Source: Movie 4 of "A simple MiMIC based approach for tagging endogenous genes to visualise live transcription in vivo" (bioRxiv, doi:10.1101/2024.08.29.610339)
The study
The authors make Drosophila stocks that use crosses to insert MS2 or PP7 RNA stem loops into genes already carrying a MiMIC transposon, plus new fluorescent coat protein stocks, and test them by live imaging in embryos and other tissues.

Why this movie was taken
It tests a second-chromosome gene, the Dpp target Race (Ance), with 24 PP7 loops inserted in its first coding intron. Males with tagged Race were crossed to females that load eggs with HisBFP (nuclei, blue) and the PP7 coat protein fused to mCherry (2xPCP2xmCherry, magenta). Coat protein binding many new RNAs at an active gene copy should give a bright magenta spot in the nucleus; unbound coat protein gives diffuse background. Anterior dorsal view of a living embryo in nuclear cycle 14, by spinning disk confocal. Left: mCherry alone; right: merge with HisBFP. The printed clock runs from 00m00s to 16m59s; its zero relative to the start of nuclear cycle 14 is not stated. The scale bar length is not stated for the movie (20 µm in the matching figure).

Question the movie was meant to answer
Can transcription of tagged Race be detected in the living embryo and, if so, where and when?

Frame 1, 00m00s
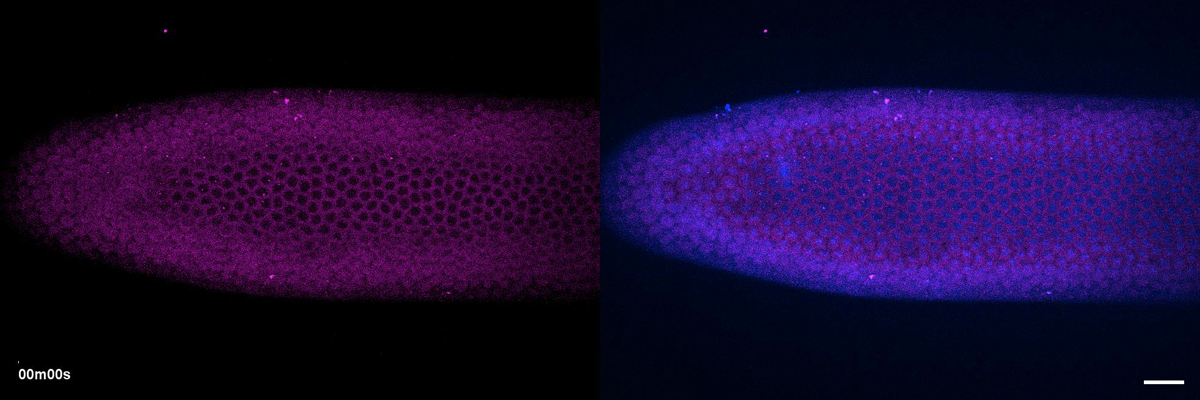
The dorsal surface of this embryo is a single layer of interphase nuclei in cycle 14, when the syncytial blastoderm is being partitioned into cells and zygotic transcription is rising strongly. From other work, Sog and its partners carry Dpp/Scw ligand toward the dorsal midline, where receptor signalling drives phosphorylated Mad with Medea into nuclei. There, together with Zen, they activate Race in the presumptive amnioserosa, so only cells exposed to high signal should respond. The tagged Race allele comes from the father, so each nucleus should show at most one active site (or two close sister copies). Because the PP7 loops are intronic, a spot should last only while loop-bearing pre-mRNA stays at the gene, before the intron is spliced out and lost.

Race is probably already being transcribed in a handful of nuclei at clock zero. Roughly six to ten compact coat protein spots stand out in the dorsal field, most of them anterior, and several lie inside or at the rim of a nucleus, as expected of active gene copies. From one time point, single spots cannot be told from small aggregates, and the larger clumps on the flank and the speck outside the embryo are probably not transcription. HisBFP marks rounded nuclei with no mitotic figures. Along the dorsal midline the unbound coat protein lies mostly around the nuclei, leaving them dark, whereas nuclei on the flanks and anterior tip do not stand out from it. That difference probably reflects the optical section through a curved embryo, though real differences in nuclear import are possible.

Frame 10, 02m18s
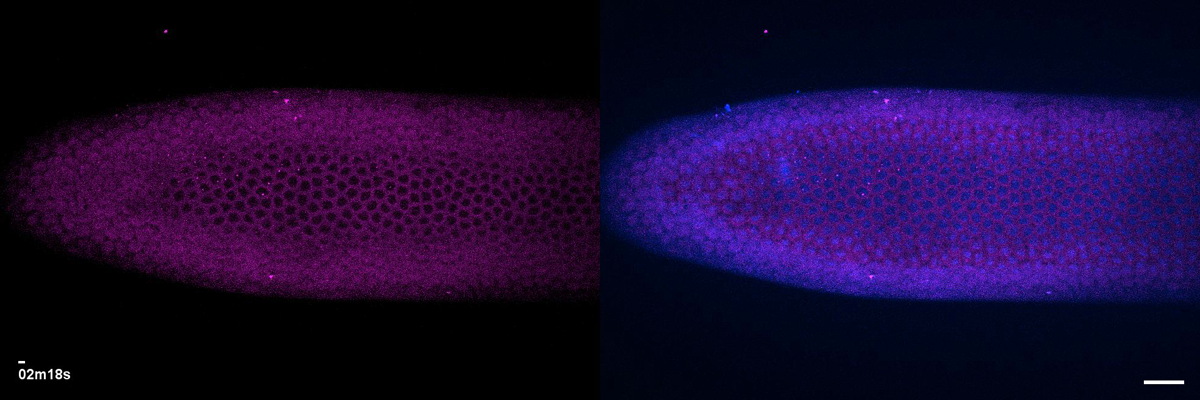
Race transcription is spreading to more nuclei of the anterior dorsal field, as polymerases copy the loops in its first intron and coat protein gathers on the nascent RNA. Clear spots rise from about six at clock zero to about a dozen by 01m48s and roughly ten at 02m18s. The brightest was present at clock zero and strengthens, as does a fainter one nearby, and others appear from about 45 s on. Most hold their places beside or inside the same nuclei. This persistence over successive time points argues against noise and fits a gene copy being read by several polymerases, although at this resolution some sit near nuclear edges and cannot be assigned with confidence.

Most neighbouring nuclei stay silent, so activation looks sparse and unsynchronised, perhaps because Smad input is still near threshold and each promoter fires by chance. The larger flank clumps and the one outside the embryo barely change, as expected of aggregates. HisBFP still shows interphase nuclei.

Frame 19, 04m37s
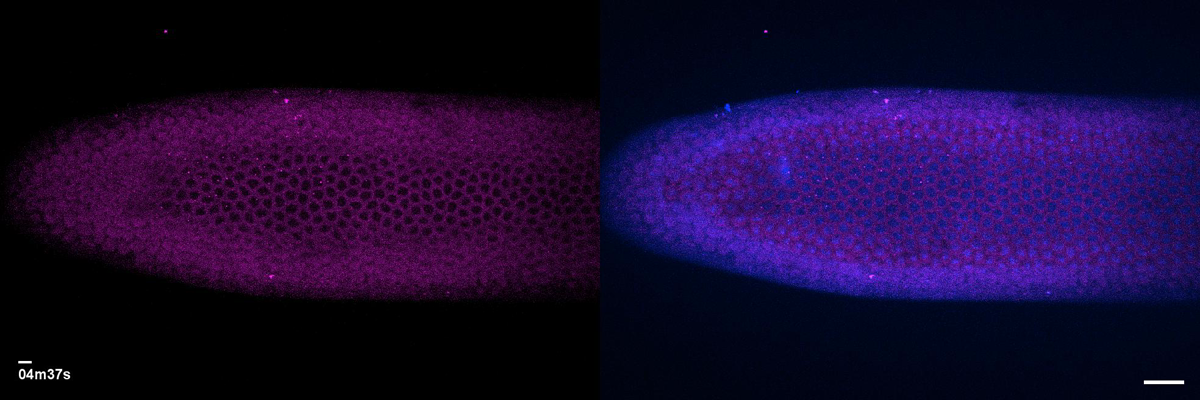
Race transcription stays sparse over these two minutes, but the set of active nuclei appears to be changing. One of the brightest dorsal puncta holds its place beside the same nucleus until about 03m36s, then weakens and is hard to find by 04m37s. Others become clearer from roughly 03m36s on, within the same anterior dorsal field and slightly farther back. Most nuclei there still lack a detectable spot.

Sites that last for minutes and then fade fit active gene copies better than inert aggregates, and the flank clumps barely change. Fading probably means that initiation at that copy has slowed while its loop-bearing introns are spliced away, so that bound coat protein disperses. A locus leaving the imaged depth could look the same. Smad and Zen input may still be low enough for promoters to fire only intermittently, since no continuous midline stripe of active nuclei has formed. HisBFP-marked nuclei remain in interphase in a nearly fixed array, so mitosis does not explain the losses.

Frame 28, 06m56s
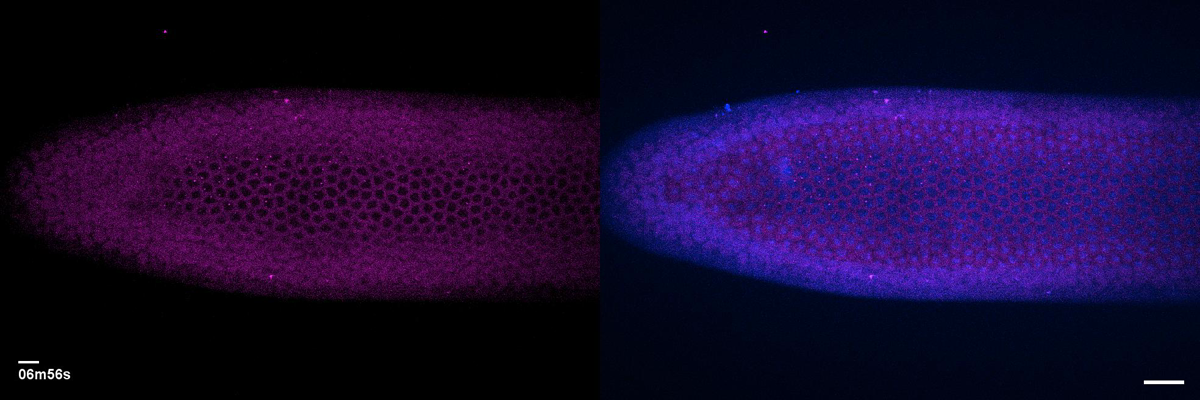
Race transcription is building modestly in the anterior dorsal field, where more nuclei now carry a distinct coat protein spot and several spots are brighter than at 04m37s. Clear spots rise from about a dozen to between 15 and 20. The gain is gradual, clearest from about 05m39s onward, and many spots stay beside the same nucleus through successive time points. A brighter spot probably means that more polymerases are on that gene copy at once, so that loop-bearing introns are made faster than splicing removes them. The diffuse coat protein seems slightly dimmer, which could exaggerate the contrast a little, but the flank clumps do not brighten in parallel.

Active nuclei lie mostly in one half of the dorsal field, with a few farther back, and silent nuclei remain among them. If this embryo is slightly rolled, that half may hold the true dorsal midline, where Dpp signalling should peak. Rising Smad input would explain the recruitment, though neither signal nor Smads are visible here. HisBFP still shows interphase nuclei that keep their neighbours, but the anterior ones have slid about a quarter of a nuclear spacing toward the posterior since clock zero.

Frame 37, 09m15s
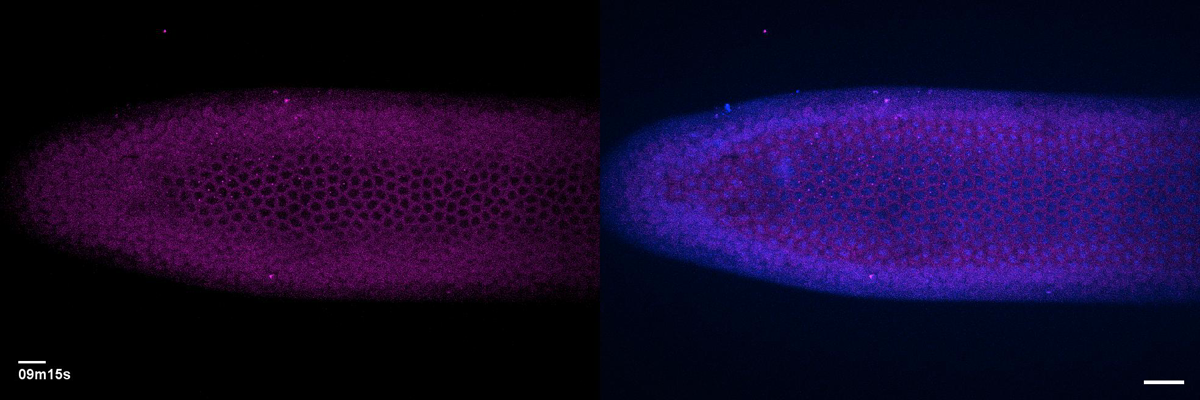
Race transcription stops building and levels off, while the nuclei that carry it keep changing. Clear coat protein spots thin from about 18 to about 11 by 08m29s, mainly in the middle of the active field from about 07m28s, then return to about 15 by 09m15s. The recovery is strongest in that same middle part, while the most anterior group loses a few of its spots.

Such nucleus-by-nucleus losses and gains fit gene copies that pause between bursts, with spliced introns releasing coat protein until initiation resumes. One copy in the active field has kept its spot since clock zero, dimming near 08m14s and brightening again by 09m15s. The contrast between nuclei and surrounding coat protein stays nearly constant in the middle of the field, so a focus change is unlikely to explain the thinning there. No continuous midline stripe has formed, so activation remains intermittent, perhaps because Smad input is still limiting.

Nuclei stay in interphase, but those in the anterior dorsal field have now slid nearly half a nuclear spacing toward the posterior since clock zero, and persistent spots ride with them. In other work, nuclei flow from both poles toward the middle of the cycle 14 embryo, most strongly on the dorsal side (PMC1794437).

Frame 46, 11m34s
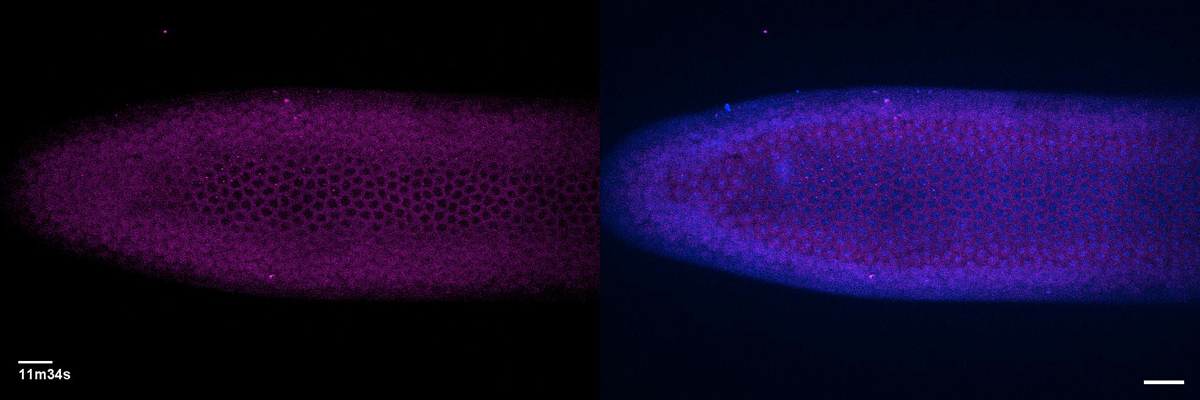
Race transcription holds its plateau and then drops. About 13 to 15 nuclei in the active half of the dorsal field carry a clear coat protein spot through about 10m48s, but only about seven do by 11m34s. The loss is largest in the middle of the active field. A small anterior group keeps its spots, along with one farther back.

Splicing should clear loop-bearing introns from a gene copy that has stopped initiating, so the losses probably mean that several copies paused within about a minute, while the persistent ones are still being read. Nuclei in the middle of the field keep almost the same contrast with the surrounding coat protein, so a focus change is unlikely to explain the drop there. The anteriormost nuclei do lose their dark, coat-protein-poor look, and weak sites could be hidden among them. In other work, nuclei move inward as well as along the surface at this stage (PMC1794437), which would take them out of a fixed optical section.

The opposite half stays almost silent, which supports a spatial restriction, probably by Dpp signalling along a slightly rolled midline. HisBFP still shows interphase nuclei, which continue to slide posteriorly in the anterior field. No continuous stripe has formed.

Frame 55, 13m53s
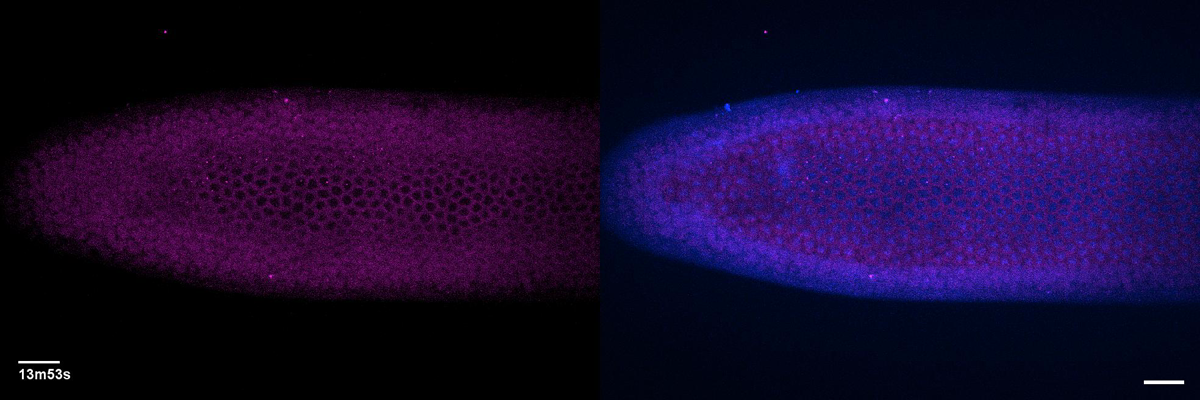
Race transcription continues as intermittent firing in the same half of the anterior dorsal field, at about half the level seen before 11m. Clear coat protein spots are fewer and fainter at 11m50s and 12m21s, about five. From about 12m52s a small group is clear again, at about eight, and several of its members persist through 13m22s to 13m53s. At least two anterior gene copies brighten again beside the same nuclei after weakening, and new spots strengthen farther back from about 12m36s. These copies probably started or resumed initiation, making loop-bearing introns faster than splicing removes them, although small focus changes could produce some of this flicker. In other work, BMP signalling sets how often the promoters of two other target genes switch on (PMC7527239), which fits pauses and restarts like these.

The restriction to one half holds: nuclei across the opposite half still show almost no spots, consistent with Smad input being limited to a slightly rolled midline. Dorsal nuclei, especially anterior ones, now contrast less with the coat protein around them, perhaps as they sink or shift relative to the optical section; this would make weak sites harder to see. HisBFP still shows interphase nuclei, and the anterior ones have slid most of a nuclear spacing toward the posterior.

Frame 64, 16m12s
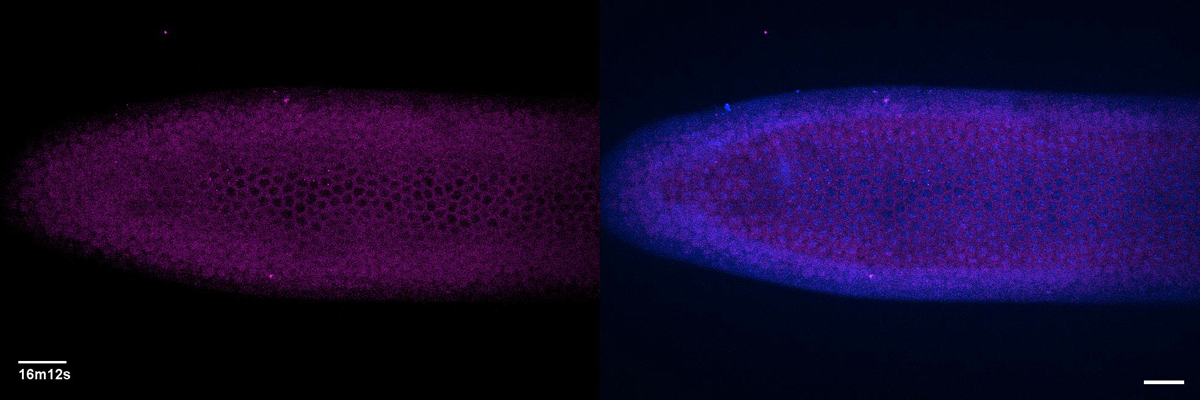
Race transcription continues in a few nuclei but becomes harder to detect by 16m12s. Through about 15m26s, several gene copies in the same half of the anterior dorsal field still carry coat protein spots, two of the brightest lying farther back in the field. Spots farther toward the flank fade first, leaving mainly a loose row near the middle of the field, which is reduced to a few spots by 16m12s. These copies may be initiating less often while splicing removes their loop-bearing introns.

In other work, phosphorylated Mad refines to a narrower stripe along the dorsal midline (PMC4933369), so narrowing of the active domain is possible. I would not conclude that here. The zone of dark, coat-protein-poor nuclei shrinks too, and its contrast falls most toward the anterior, as it would if nuclei sank below the optical section; weak sites there could be hidden. The two largest flank clumps show no matching sudden loss at 16m12s.

The opposite half stays almost silent, no continuous stripe forms, and HisBFP still shows interphase nuclei. The anterior ones have now slid about one nuclear spacing posteriorly since clock zero, while those farther back have edged forward, so the field is being compressed along its length.

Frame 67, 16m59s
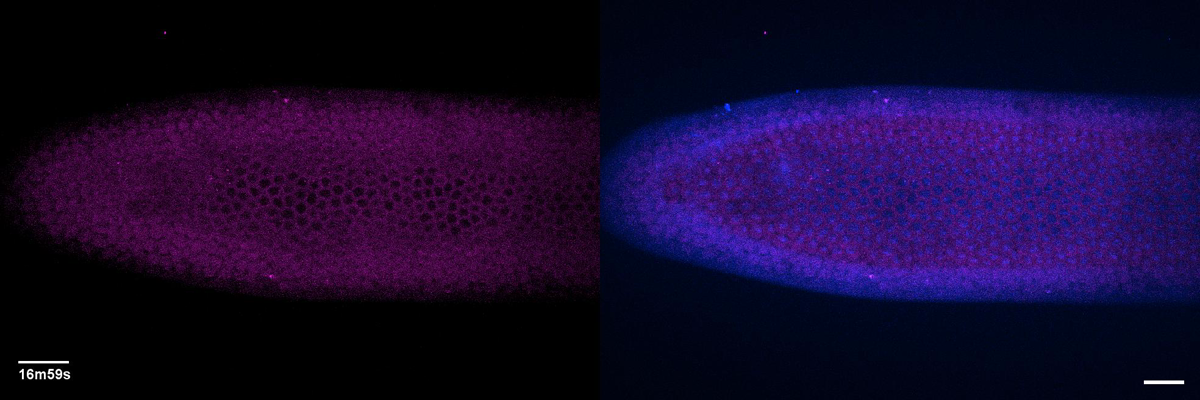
Race transcription dwindles further over these last 47 s but does not stop. Spots farther back in the dorsal field, clear at 16m12s, weaken and are nearly gone by 16m59s. Two or three gene copies near the anterior end of the field keep a coat protein spot beside the same nuclei throughout. Those copies are probably still being initiated, because splicing should otherwise remove the loop-bearing introns. The losses farther back come without a marked change in how nuclei there contrast with the coat protein around them, so they probably reflect paused initiation more than lost focus. Another small spot nearer the anterior tip also holds its place, but it lies apart from the main group and could be an aggregate. Fainter puncta come and go within single time points, too briefly to count as bursts.

HisBFP still shows interphase nuclei, and the opposite half remains almost silent. The tagged gene thus gives detectable, sparse and intermittent signal in the anterior dorsal region, consistent with Dpp control. Without a continuous stripe here, the movie cannot show whether Race's full domain forms later or is missed by weak signal or imaging depth.

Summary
In other work, Dpp/Scw signalling sends phosphorylated Mad and Medea into dorsal midline nuclei, where they activate Race together with Zen. Here, polymerases copying the tagged first intron make PP7 loops that gather coat protein into a spot, which should fade once splicing outpaces new initiation. A handful of anterior dorsal nuclei already carried such spots at 00m00s, and about twice as many did by 02m. Clear spots rose again between 05m39s and 06m56s, to between 15 and 20, and stayed near 11 to 16 through 10m48s while individual copies dropped out and others joined. They then fell to about seven by 11m34s, recovered slightly around 13m22s, and dwindled to two or three by 16m59s. Individual copies gained and lost signal while neighbours stayed silent, which fits intermittent initiation. Nuclei stayed in interphase, and no continuous midline stripe formed. The anterior nuclei slid about one nuclear spacing posteriorly, carrying persistent spots with them. Fading contrast makes the late decline uncertain at the anterior, though the drop near 11m34s came while contrast in the middle of the field barely changed.

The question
The movie answers partly. Transcription of tagged Race is probably detectable: spots persist for minutes beside the same nuclei, move with them, then fade or return, while the largest flank clumps stay put and dim only slowly. The frames at 02m18s, 06m56s and 10m48s show this best. Active nuclei lie in the anterior dorsal field, mostly in one half, from clock zero to the end, so onset came before the movie. Because clock zero is not tied to the start of cycle 14, these times do not give true developmental timing. The view omits the posterior embryo, and there is no untagged control, so the full domain and the identity of each spot remain unproven.

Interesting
1. Active nuclei favour one half of the dorsal field, in a band about four nuclei wide that reaches the middle of the visible surface. The embryo may be rolled, so that half holds the Dpp peak, or activation may be truly asymmetric. I am confident of the bias, not its cause. Staining the same embryo for phosphorylated Mad, or repeating with controlled orientation, would test this.

2. Neighbouring nuclei differ, and sites flicker. BMP level sets how often the promoters of two other targets switch on (PMC7527239), so Race initiation may also be bursty, though rapid intron loss or focus drift could contribute. I am fairly sure the flicker is biological. Tracking sites in full z-stacks, with loops moved to the 3′ UTR or Dpp dose altered, would separate these causes.

3. Anterior dorsal nuclei slide posteriorly while those farther back edge forward, and the zone of nuclei poor in coat protein shrinks, mostly after 09m15s. In other work, cycle 14 nuclei flow from the poles toward the middle, most strongly dorsally, and also move inward (PMC1794437). Both changes here fit that. I am confident of the sliding; sinking is a guess, since focus drift or import of coat protein could also lower the contrast. Z-stacks with a membrane marker in embryos without the PP7 loops would distinguish these.

